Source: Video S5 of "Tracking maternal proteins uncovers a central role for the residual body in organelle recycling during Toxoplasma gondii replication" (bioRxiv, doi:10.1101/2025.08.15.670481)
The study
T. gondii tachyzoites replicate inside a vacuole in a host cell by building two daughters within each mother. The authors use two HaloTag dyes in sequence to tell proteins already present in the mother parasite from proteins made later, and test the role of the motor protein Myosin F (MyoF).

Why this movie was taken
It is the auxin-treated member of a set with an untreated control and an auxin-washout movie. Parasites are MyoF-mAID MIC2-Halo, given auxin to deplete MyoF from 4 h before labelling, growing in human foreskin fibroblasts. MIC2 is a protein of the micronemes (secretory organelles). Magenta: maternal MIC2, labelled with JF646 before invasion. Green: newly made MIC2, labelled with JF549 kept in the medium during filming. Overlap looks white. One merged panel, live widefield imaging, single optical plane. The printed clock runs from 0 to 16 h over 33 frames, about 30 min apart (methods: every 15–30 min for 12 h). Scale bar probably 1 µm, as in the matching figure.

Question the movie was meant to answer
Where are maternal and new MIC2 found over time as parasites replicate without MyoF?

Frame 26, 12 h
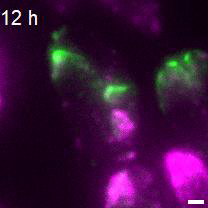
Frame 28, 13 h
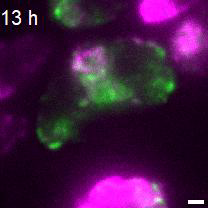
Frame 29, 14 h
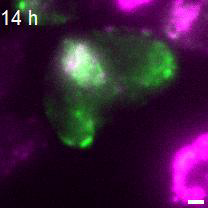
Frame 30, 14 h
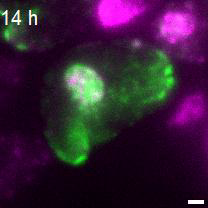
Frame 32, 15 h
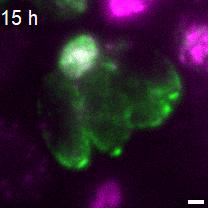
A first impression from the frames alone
Basal deposit becomes rich in new MIC2 as the first daughters' apical stores apparently join it. Seen: at 11-12 h the deposit is mainly maternal. At 13 h two bright new-MIC2 stores, probably the first daughters' apices, lie next to the maternal ring (frames 27-28). By 14 h one mixed mass remains, it stays through 16 h, and new tips lie about one cell length away. Inference: in a second budding round without MyoF, MIC2 made after the first labelling becomes the 'old' store and is abandoned in turn. Loss would then follow location or generation, not which dye the protein carries, and the residual body would grow each round. Ongoing misdelivery of fresh MIC2, or stacking of two pools by tilt, could look similar.

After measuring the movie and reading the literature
Fresh adhesin is stranded at the second division
In one filmed vacuole of parasites lacking the motor Myosin F, the leftover body that at first held mainly the original MIC2 became rich in newer MIC2 within about 1 to 1.5 hours at the second division, as two bright stores of newer MIC2 beside it disappeared; the source paper already states and draws this outcome.

The tests that would settle the mechanism cannot be run on this movie: there is one focal plane, no budding marker and no third label. What follows rests on 1 of 1 vacuole.

Toxoplasma builds two daughters inside each mother, and micronemes left in the mother normally reach the daughters, partly through the residual body. Without MyoF they are stranded there. The question was whether MIC2 made after the first labelling is stranded in turn.

The observation holds. At 11-12 h the deposit is mainly maternal (green/magenta 0.25-0.32); from 14 h to 16 h it is mixed (1.2-1.6), and its own green rises from 58 to 186-235. Its share of the vacuole's green rises from 0.12-0.15 to 0.18-0.23, so it outpaces the general rise, modestly. A neighbour deposit does not change. The apparent change of scene between frames 27 and 28 is a turn of the whole field.

The proposed route fits what is seen. Two bright stores stand apart from the deposit at 12-13 h, touch it in frame 28 and are no longer separate in frame 29, while new tips appear elsewhere. But the green budget does not prove it. Deposit plus stores jumps from 127 to 209 thousand units before the merger, and over the merger the total falls by 29% or rises by 10% depending on disc size. Some direct delivery of just-made protein remains possible. That the stores are the first daughters' apices, and lie within the residual body, is inferred.

The other movies help only a little. In the washout movie green caps come to lie beside the deposit, but hand-placed measurements show no lasting gain in the deposit's share of green, so I do not count it as a repeat; an earlier automatic measurement that suggested one was off-centre. The one untreated vacuole passes its second division without a large deposit.

The finding is not new. The paper states that proteins made in earlier cycles become inherited material and that these pools accumulate in the residual body under MyoF depletion. Figs. 7A, S8 and S9 show new MIC2 in the deposit at stage 4, more clearly than at stage 2. Fig. 8E prints stills of this movie, faint at 11:30 and bright at 16:30, and Fig. 9B draws the outcome. Earlier papers report microneme accumulation on MyoF loss and MIC2 recycling through the residual body.

What is left is a possible timing detail: collapse of whole stores within 1 to 1.5 h. It needs more vacuoles, 3D stacks and unclipped data.

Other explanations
- Direct misdelivery of just-made MIC2 to the residual body. For: green rises sharply at this time, in control too, and deposit plus stores rises 64% in one frame. Against: two stores disappear as separate objects while the deposit brightens. As main cause about 0.13; as a contributor it cannot be excluded.
- Overlap in projection after tilt. For: single plane, whole-field rotation at frames 27-28. Against: one mass persists for frames 29-33 through further movement. Maximum projections in the paper do not exclude overlap either. About 0.07.
- Different vacuole or splice at frames 25-26. Against: neighbours rotate with it at 27-28, but 25-26 is a weak match. About 0.03.
- Bleed-through or rescaling. Against: bright magenta neighbours keep a low green/magenta ratio. About 0.02.

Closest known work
Nearest: the source preprint itself, 10.1101/2025.08.15.670481 (opened as PDF): same claim, same movie. Left as new: only the frame-by-frame route and its speed, in one vacuole.
- PMC7880465 (Carmeille 2021, passages opened): MyoF knockdown gives AMA1 micronemes in the residual body in 67% of vacuoles against 5% of controls. Differs: fixed, no old/new pools. It credits reference 44 with the first report.
- PMC6744512 (Periz 2019, passages opened): dual-labelled MIC2 recycled through the residual body by F-actin; MyoF proposed as motor. Differs: no MyoF depletion with dual label.
- Jacot 2013 (EMBO J): not in the open search, not opened; the source preprint says it reported residual body enlargement with micronemes and rhoptries.

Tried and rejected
- Splice at frames 27-28: rejected by rotation matching.
- Bleed-through or gain change: rejected with the neighbour deposit.
- Strict green budget: rejected as proof; depends on disc size and jumps before the merger.
- Video S6 as a measured repeat: withdrawn; automatic tracking was off-centre, and hand-placed discs show little or no gain in share.
- First-round test (does the first deposit match the mother's apical pool?): magenta clipped, unusable.
- Pixel correlation inside the deposit: unstable (-0.07 to 0.73), not used.

